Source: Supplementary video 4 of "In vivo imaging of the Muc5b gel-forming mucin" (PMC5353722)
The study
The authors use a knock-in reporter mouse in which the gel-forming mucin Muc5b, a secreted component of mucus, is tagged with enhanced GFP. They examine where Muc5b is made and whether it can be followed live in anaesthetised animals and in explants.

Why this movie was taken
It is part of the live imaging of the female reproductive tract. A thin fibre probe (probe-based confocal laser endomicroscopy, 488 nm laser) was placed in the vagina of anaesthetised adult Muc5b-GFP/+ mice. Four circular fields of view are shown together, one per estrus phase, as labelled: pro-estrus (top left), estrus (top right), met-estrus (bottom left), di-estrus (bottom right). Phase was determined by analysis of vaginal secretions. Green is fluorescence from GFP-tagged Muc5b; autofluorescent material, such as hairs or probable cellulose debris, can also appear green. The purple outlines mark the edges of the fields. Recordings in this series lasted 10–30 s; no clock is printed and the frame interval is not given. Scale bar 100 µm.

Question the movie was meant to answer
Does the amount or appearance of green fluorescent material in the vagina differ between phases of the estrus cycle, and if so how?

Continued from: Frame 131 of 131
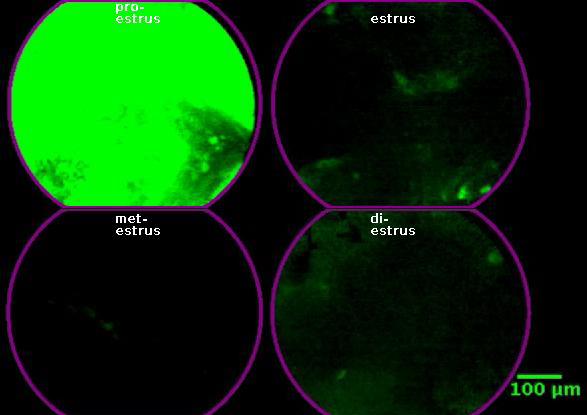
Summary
Muc5b chains form a hydrated, viscoelastic gel. In women, ovarian hormones control its secretion by the endocervix and the mucus moves down into the vagina (PMC10888570), so vaginal Muc5b here may have drained from there. At pro-estrus, the lumen holds dense Muc5b throughout. The gel surrounds a signal-free pocket (frame 2), slides rapidly across the probe (frames 3–13), then splays, shears and is squeezed around weaker gaps (frames 20–83). Saturating gel grows from about a tenth to about three quarters of the measured area (frames 2–117) and comes nearly to rest on the tip, consistent with mucus adhering to the probe, before some gaps partly reopen (frame 131). Probably wall, breathing or probe movement, with focal change, drives this; secretion is not required.

At estrus, faint patches give way to a structured sheet that slides past (frames 61–67), stays linked for a while to a fixed point by a thin thread that later slackens and parts (frames 66–81), turns back (frame 83) and disperses (frames 117–131). Met-estrus is nearly empty apart from early specks (frames 2–6) and later granules, strands and streaks (frames 69–131). Di-estrus shows a fluctuating, mostly featureless haze with occasional specks. No clock is printed; recordings in this series lasted 10–30 s.

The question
Yes, the fluorescent material differs between these recordings, in both amount and appearance. Mean displayed signal over the movie is roughly 190 at pro-estrus, 23 at estrus, 13 at di-estrus and 1 at met-estrus, on a scale of 255. Pro-estrus has persistent, often saturating gel with strands, beads and dark inclusions (frames 2, 13, 46, 67, 131). Estrus is intermediate and variable, from weak patches (frames 2, 13, 46) to a textured sheet (frame 67) and scattered clumps (frame 131). Met-estrus has the least, with only transient material that autofluorescent particles could explain. Di-estrus has dim haze and a few specks.

The movie answers the question partly. The pro-estrus contrast is clear, but one field per phase cannot establish a cycle effect. Saturation prevents quantification, and matched display settings are not stated. Weak signals may be autofluorescence: a wild-type recording from the same series, at the vaginal entrance and cervix, also shows specks, a faint strand and a diffuse haze without any GFP.

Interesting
First, the pro-estrus gel is heterogeneous: strands run between dense masses, tilt and splay as gaps deform (frames 20–46). Mucin may form strands or layers that align under strain. I am moderately confident in the deformation, less in its cause. Timed imaging during controlled probe movement, plus microrheology of collected gel, would test this.

Second, dark inclusions recur in the dense gel (frames 13, 46, 131). They could be gaps in the gel or nucleated epithelial cells, which dominate vaginal smears at proestrus; leukocytes are less likely, being scarcest at proestrus and estrus in mice (PMC6062573). Confidence is low. Nuclear, keratin and leukocyte labels would distinguish these.

Third, the estrus sheet moves as a connected layer with beads (frames 66–83) and draws out a thread between its edge and a fixed point (frames 66–77), which suggests cohesive, mucus-like material, then disperses. It could be cornified cells shed with a thin Muc5b coat, residual mucus, or autofluorescent cells alone. I am confident that it moves, but unsure what it is. Wild-type littermates imaged at estrus, spectral imaging, and Muc5b and keratin staining of recovered material would decide.

